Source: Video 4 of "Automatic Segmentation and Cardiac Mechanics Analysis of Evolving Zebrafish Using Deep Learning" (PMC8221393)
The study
The authors image beating hearts of living, anaesthetised tg(cmlc2:gfp) zebrafish (GFP marks heart muscle) at 2 to 5 days postfertilization by light-sheet microscopy, synchronise the slices into 4D data, and train a U-net on manual segmentations to outline the space inside the heart and measure its volume.

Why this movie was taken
The text cites it with the step that uses the segmentation to treat atrium and ventricle separately. It shows a 3D surface rendering, not raw fluorescence: red is probably the segmented intracardiac volume (atrium plus ventricle), on a grey background. One panel; no chamber is labelled. Stage is not printed; the related figure is at 4 days. It is unsure whether this is the manual or U-net segmentation, and which processing step it shows. 20 frames; the clock runs 0 to 19 s, 1 s per frame, probably a frame count rather than true heartbeat time. Scale bar 30 µm.

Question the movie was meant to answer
What shape does the segmented inner volume have, and how does each part of it change over time as the heart beats?

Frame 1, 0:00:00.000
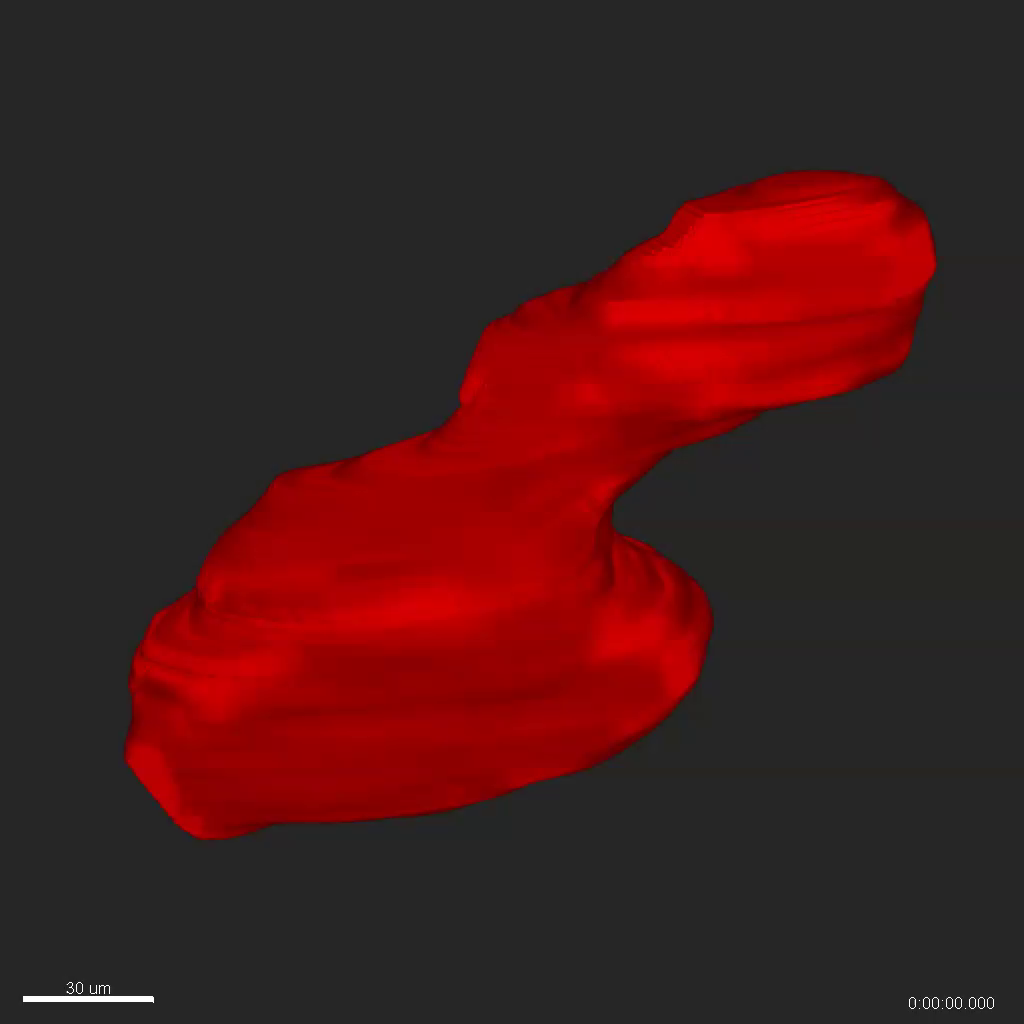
The embryonic zebrafish heart is a two-chambered pump: blood enters the atrium from the sinus venosus, passes through the atrioventricular canal into the ventricle, and leaves through the outflow tract. At these stages a thin muscle wall encloses each chamber. Pacemaker cells at the inflow trigger a wave of excitation that crosses the atrium, slows at the canal, then spreads through the ventricle, so the chambers normally contract in turn. The surface here is probably the blood-filled space inside that wall, outlined with GFP-marked myocardium as its border; its changing shape should report how each chamber fills and empties.

At this moment the heart holds one broad, swollen lobe, roughly 130 µm across, joined to a slimmer, elongated lobe through a neck that is pinched on one side, probably the atrioventricular canal. The unequal lobes suggest that the chambers are in different phases, the broad one relatively full and the slim one relatively empty, but a single frame cannot separate phase from built-in size differences, or tell which lobe is the atrium. The unbroken neck does not prove an open valve, since leaflets may not be resolved, and the fine parallel ridges probably come from stacked slices rather than trabeculae.

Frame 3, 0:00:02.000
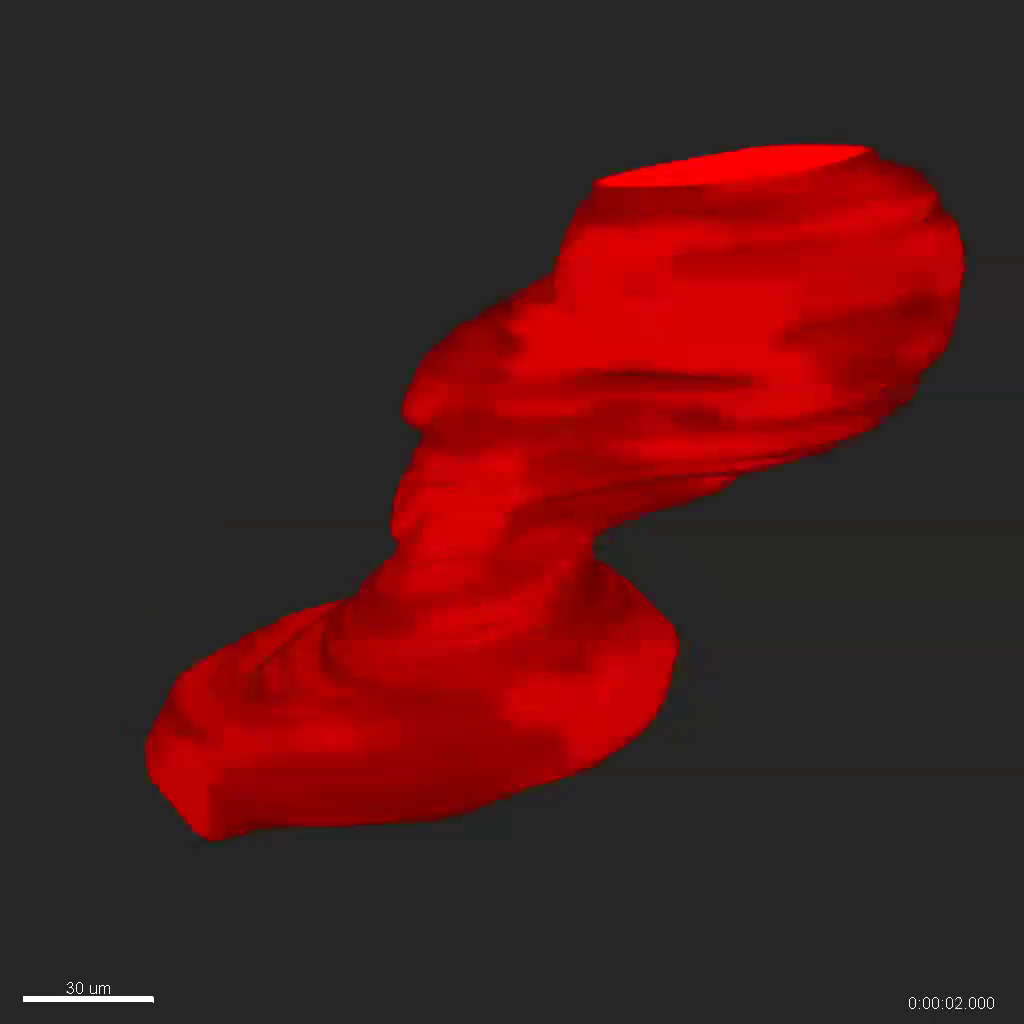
The two chambers are trading volume, as expected of a heart whose atrium and ventricle contract in turn. The broad chamber empties, mainly by drawing in its side nearest the canal while its far edge stays almost in place. The slim chamber swells to become the larger one. This reversal supports a difference in phase, rather than fixed size alone, behind the earlier imbalance. The slim chamber starts widening at clock 1 s, before most of the broad one's loss, though uneven slices then make small steps unreliable.

In the shrinking chamber, cardiomyocytes are probably shortening as calcium activates their sarcomeres, squeezing the lumen. The atrium could be pushing blood into the ventricle, or the ventricle could be ejecting through the outflow tract while the atrium refills from the veins; the exchange alone fits both. The canal stays open to about 45 µm throughout, no narrower than at the start, so a wide lumen connects the chambers during this exchange; it only stands out more because the adjoining lumen withdraws. Its pinched side shifts about 10 µm toward the shrinking chamber, probably pulled by it. The swelling chamber ends in a flat face, probably the edge of the stack, so its filling may be underestimated.

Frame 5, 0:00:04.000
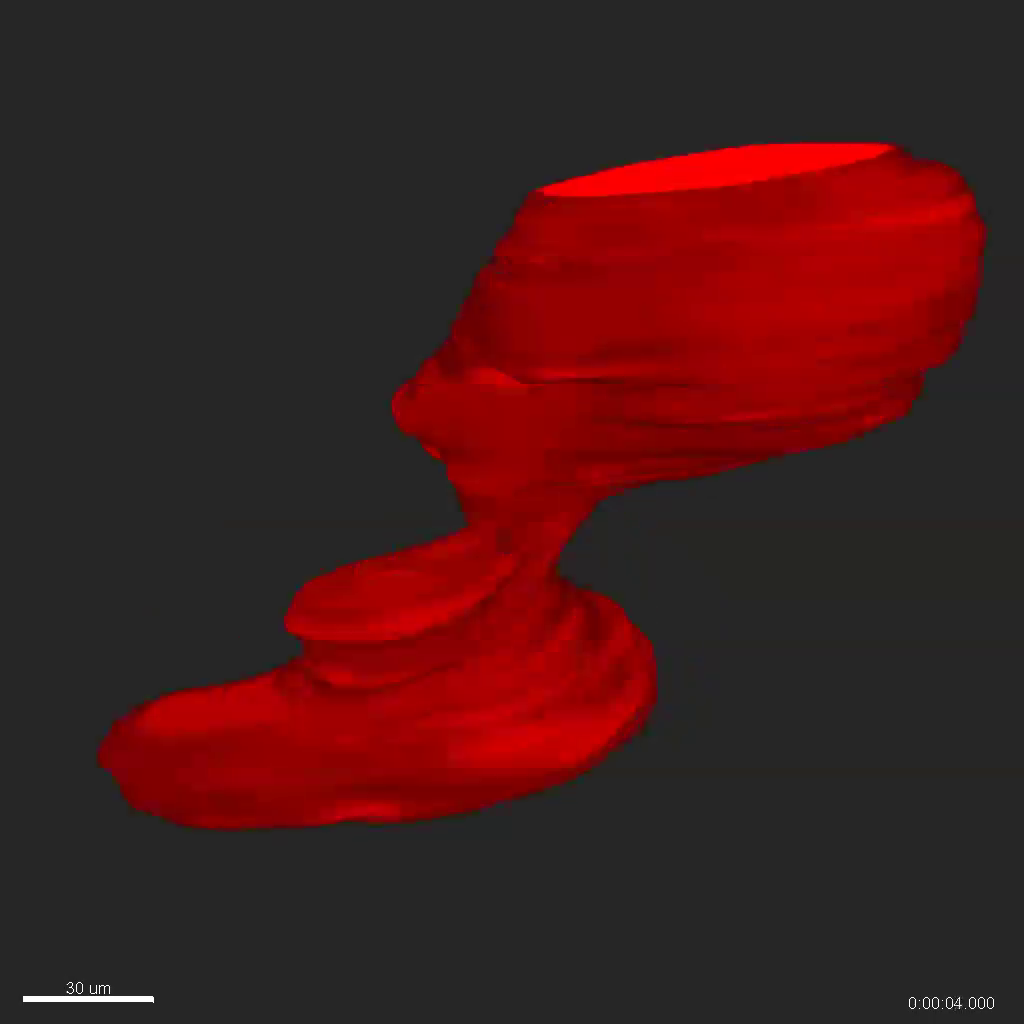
The canal between the chambers is narrowing while the flat-faced chamber keeps filling. The neck loses roughly half its width, from about 45 to 20 µm, with most of the change by clock 3 s. The filling chamber broadens further, and its cut face lengthens from about 60 to 80 µm. The other chamber does not simply shrink: it flattens and lengthens slightly, while a ledge grows out beside the canal with a groove beneath it.

Canal muscle may be constricting, perhaps as the conduction wave reaches it; in embryonic zebrafish, canal contraction and endocardial cushions or leaflets limit backflow. That could follow atrial emptying into a filled ventricle. Equally, the ventricle could be ejecting against a closing canal while the atrium refills from the veins, which would more easily explain filling through a narrowing neck. Neither is settled. The ledge could be a lumen pocket, perhaps the base of the outflow tract, or an offset between segmented slices.

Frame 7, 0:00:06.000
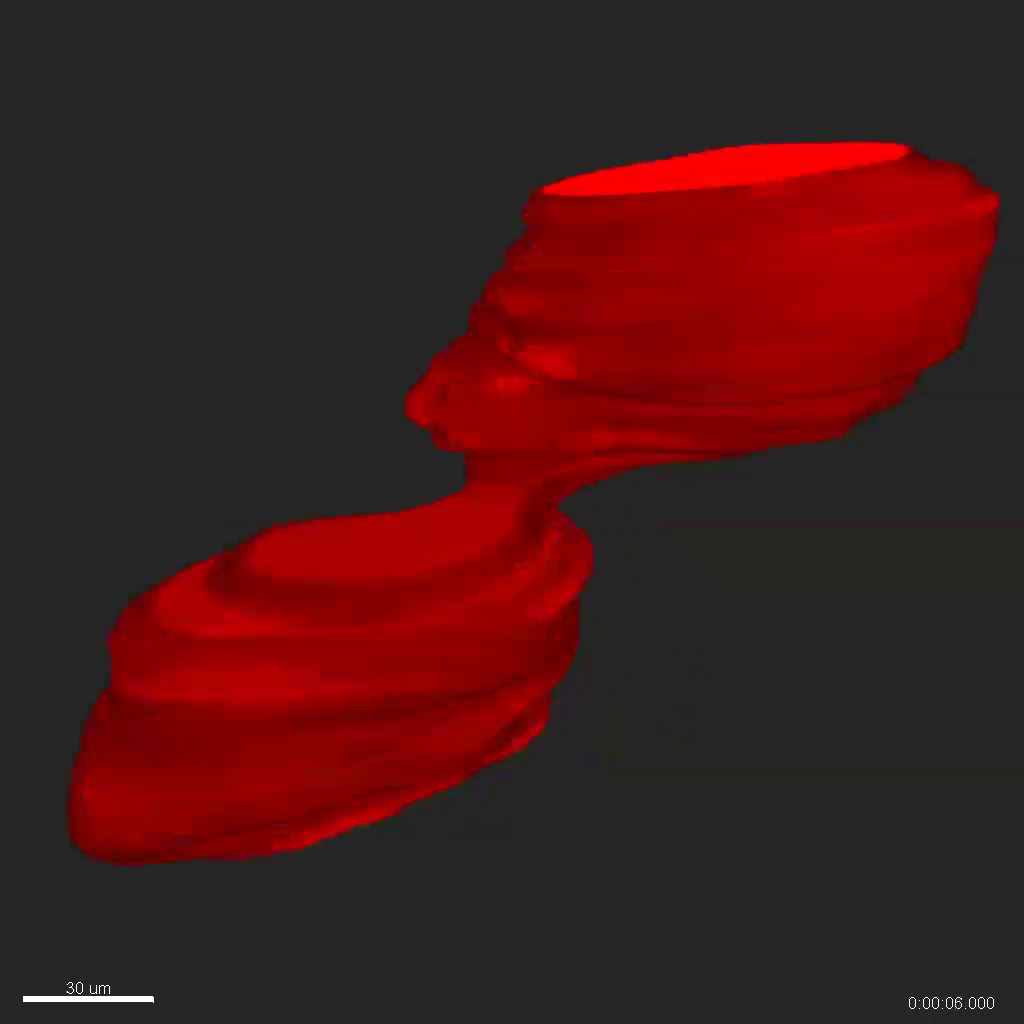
The emptied chamber is now relaxing and refilling, while its flat-faced neighbour stays close to its largest size. The refilling lumen deepens from a flattened, stepped shape to a rounded sac, with most of the gain after clock 5 s. It expands chiefly on the canal side, where it had withdrawn earlier, although one flank still draws in. The ledge broadens and merges into this shoulder, so it was more likely canal-side lumen starting to refill than the base of the outflow tract.

Because the full chamber loses only a little near the canal, it does not obviously supply this blood. That favours the refilling chamber being the atrium, fed from the sinus venosus, and the full one being the ventricle it had just loaded. A ventricle filling from an atrium topped up by the veins remains possible, as the cut face hides some volume. The canal shortens but stays about 20 µm wide, so it gives no clear sign of valve state.

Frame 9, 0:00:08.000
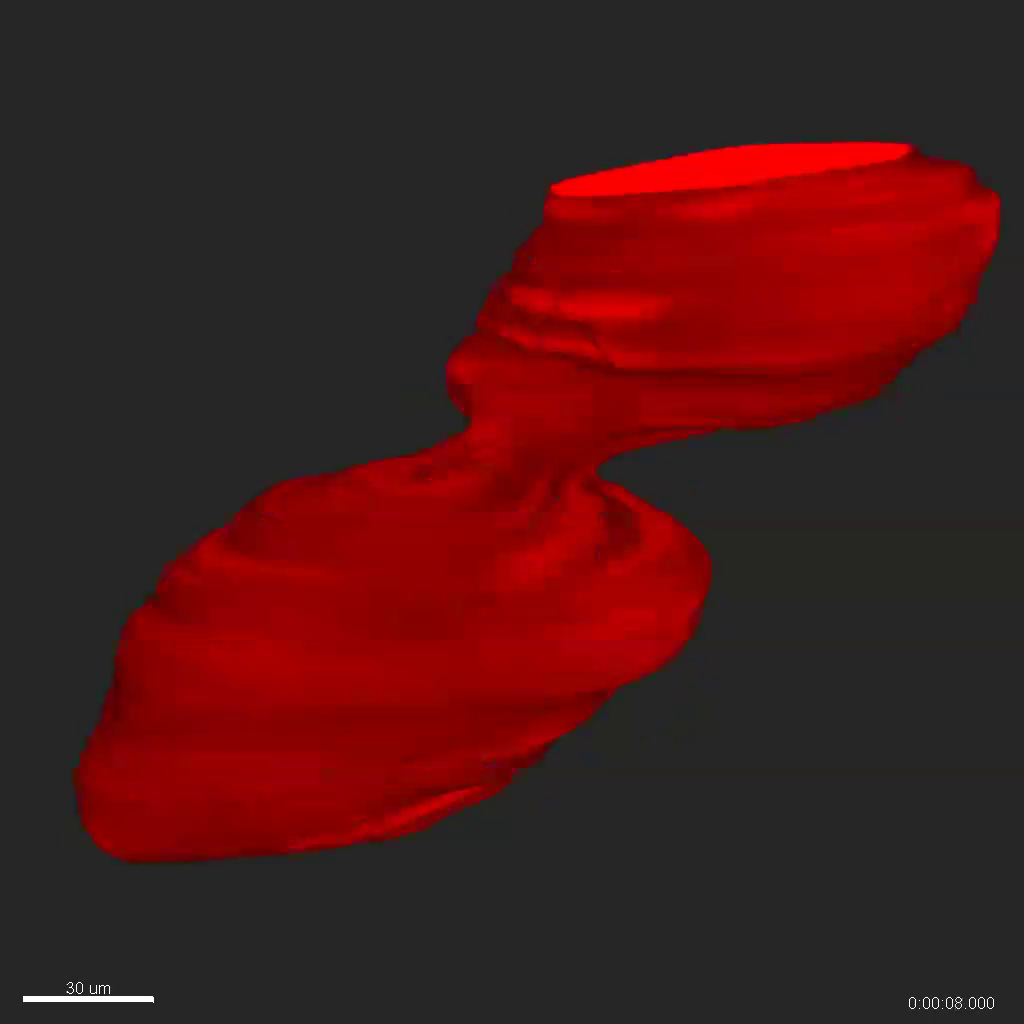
The refilling chamber is now filling fast, and its relaxed wall lets the lumen round out almost entirely on the canal side. That flank moves outward by about 25–30 µm, first as a local bulge at clock 7 s and then as one smooth shoulder, while the far end hardly moves. The flank that was still drawing in has therefore reversed.

The flat-faced chamber begins to give up volume near the canal: its small bulge there retreats by roughly 10 µm and its lower border lifts, but its far side holds. The canal shifts toward this chamber and widens from about 20 to nearly 30 µm. A contracting ventricle pulling the canal toward itself would help an atrium draw in venous blood, and the gain looks larger than the loss. However, a widening canal with loss on one side and gain on the other also fits an atrium starting to fill a ventricle, so my earlier leaning weakens.

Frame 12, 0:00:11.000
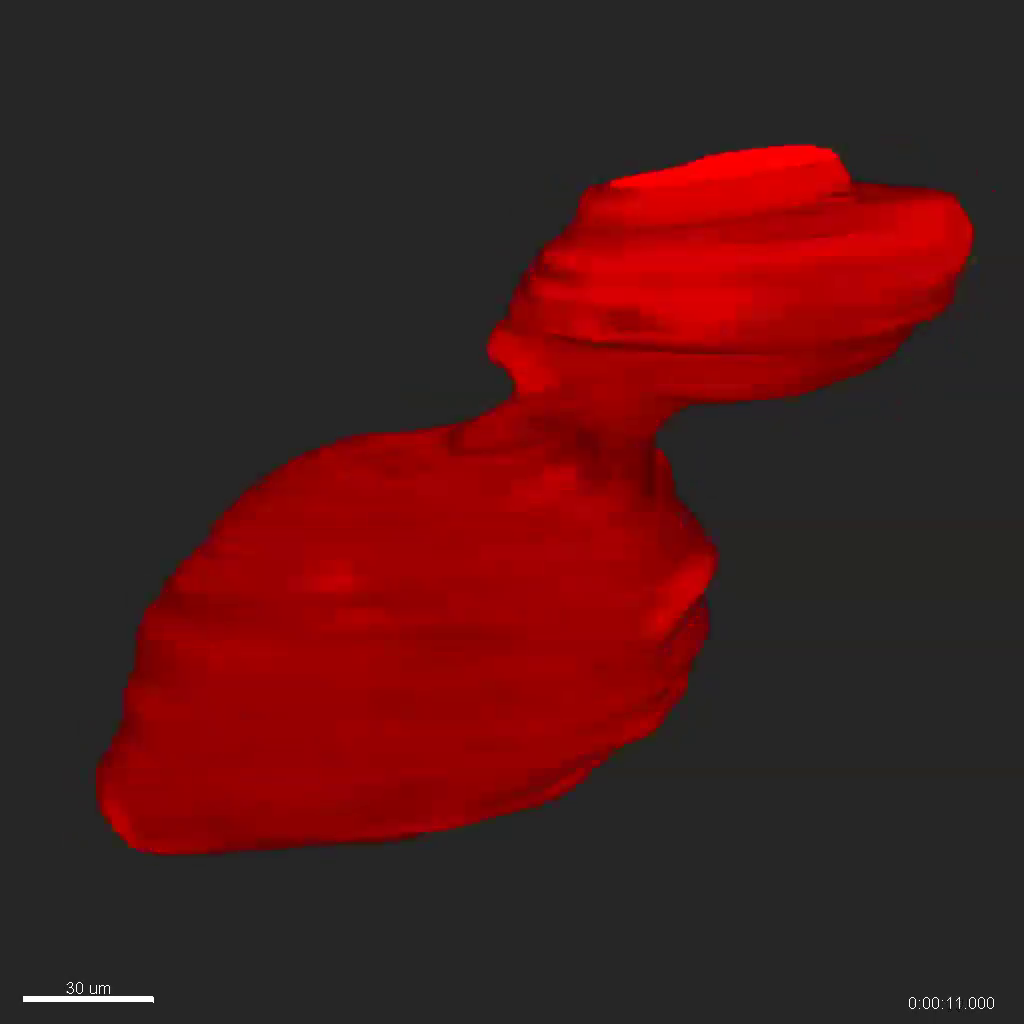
The flat-faced chamber has moved into clear contraction, and its neighbour is nearing full size. Emptying is no longer confined to the canal side: the cut face barely changes by clock 9 s, then shortens from about 80 to 50 µm by 11 s, while the lower border and the far flank draw in. This suggests muscle shortening around most of the chamber. The neighbour fills chiefly along its lower canal-side flank, which moves out by nearly 20 µm; its far tip retreats slightly.

The canal stays about 30–35 µm wide and its waist shifts roughly 15 µm toward the contracting chamber, probably pulled by it. One chamber emptying and the other filling through an open canal would fit a flat-faced atrium loading a ventricle. However, the canal was wider still, about 45 µm, when the broad chamber emptied and the flat-faced one swelled at clock 0 to 2 s, so its width does not separate the two assignments. With leaflets unresolved, a contracting ventricle beside an atrium filling from the veins fits as well, and chamber identity stays open.

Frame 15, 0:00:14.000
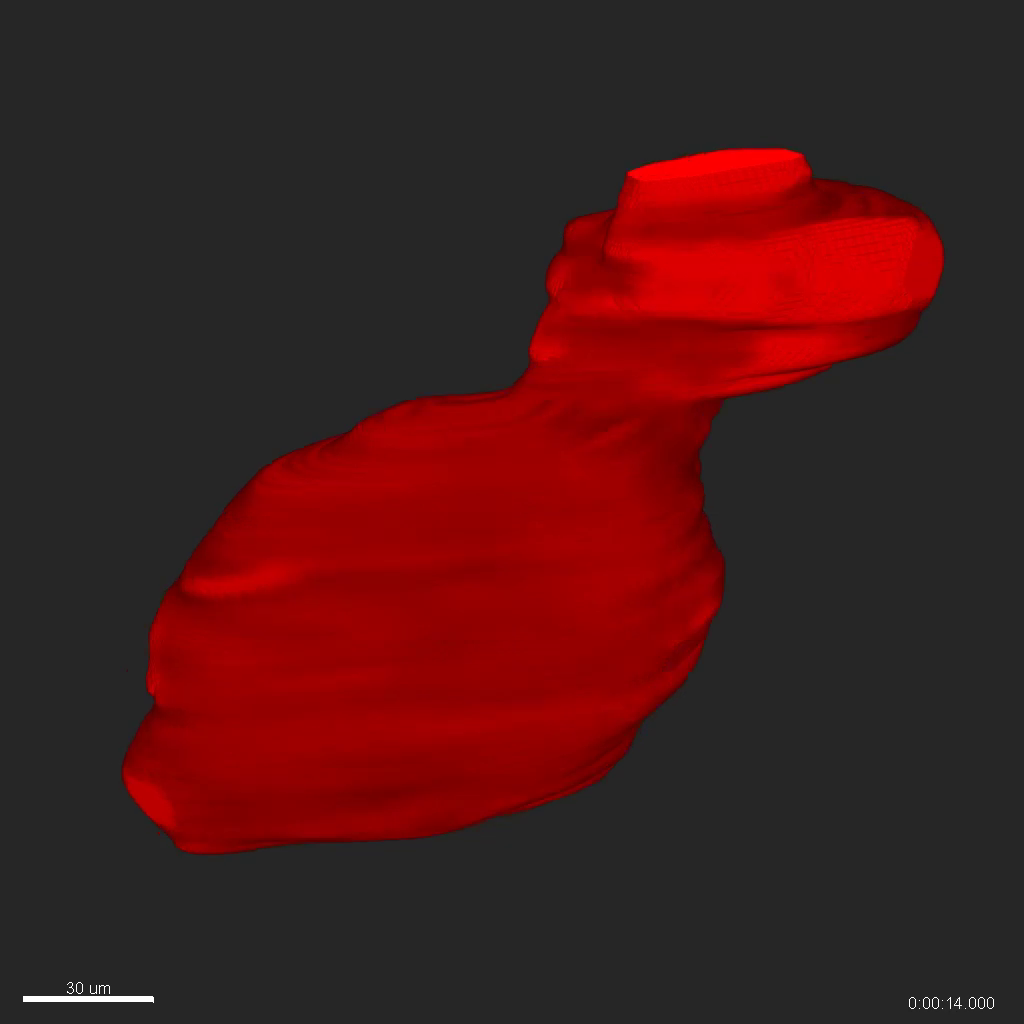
The flat-faced chamber keeps contracting, but its fastest narrowing is over, and its neighbour has stopped clearly enlarging. The cut face shortens from about 50 to 40 µm by clock 12 s and then changes little, and the far tip also draws in mostly by then. The canal-side flank continues inward by about 5–10 µm in all, as expected if emptying is nearing its end.

The canal steadily widens from about 34 to 44 µm and merges with the neighbour's rising shoulder. That chamber gains lumen beside the canal while its far tip retreats by about 6 µm, so it is partly being drawn toward its contracting partner, not simply filling. A broad passage late in emptying would suit an atrium loading a ventricle. Yet a contracting ventricle could also pull the canal and atrium toward itself, and the far tip's retreat might be early atrial contraction starting at the inflow. The canal was just as wide during the opposite exchange at clock 0 to 2 s, so flow direction and chamber identity remain unproven.

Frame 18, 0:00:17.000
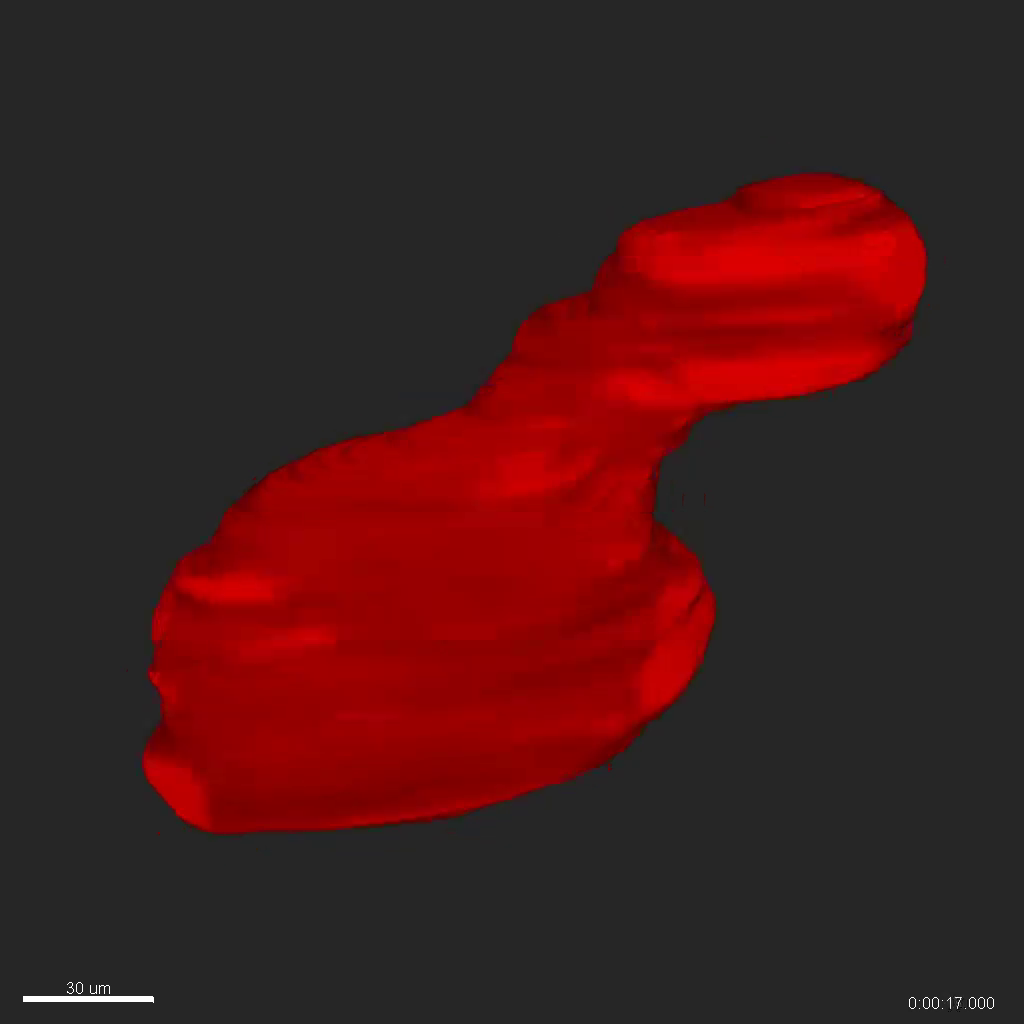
The flat-faced chamber is reaching the end of its contraction as its broad neighbour begins to empty, so the two phases overlap briefly. The former's cut face holds until clock 15 s, then disappears by 16 s as the lumen withdraws from the probable stack edge, leaving a slim, rounded lobe. The broad chamber loses lumen mainly below the canal, where its flank retreats by about 10 µm and forms a deepening notch. Its far tip and lower border draw in by roughly 5 µm, making active contraction likelier than the simple pull I proposed at clock 14 s.

The whole outline shrinks by about 9%, so exchange between the two lumens probably does not explain everything; some blood may have left the segmented volume, although depth along the line of sight is hidden. A ventricle starting to eject through the outflow tract as the atrium finishes emptying would do this. So would an atrium starting its next contraction while the ventricle finishes ejecting, and no outlet is resolved to choose between them. The canal lengthens and stays roughly 35–45 µm wide, so closure is not evident. The arrangement now resembles clock 0 s, suggesting a nearly completed cycle.

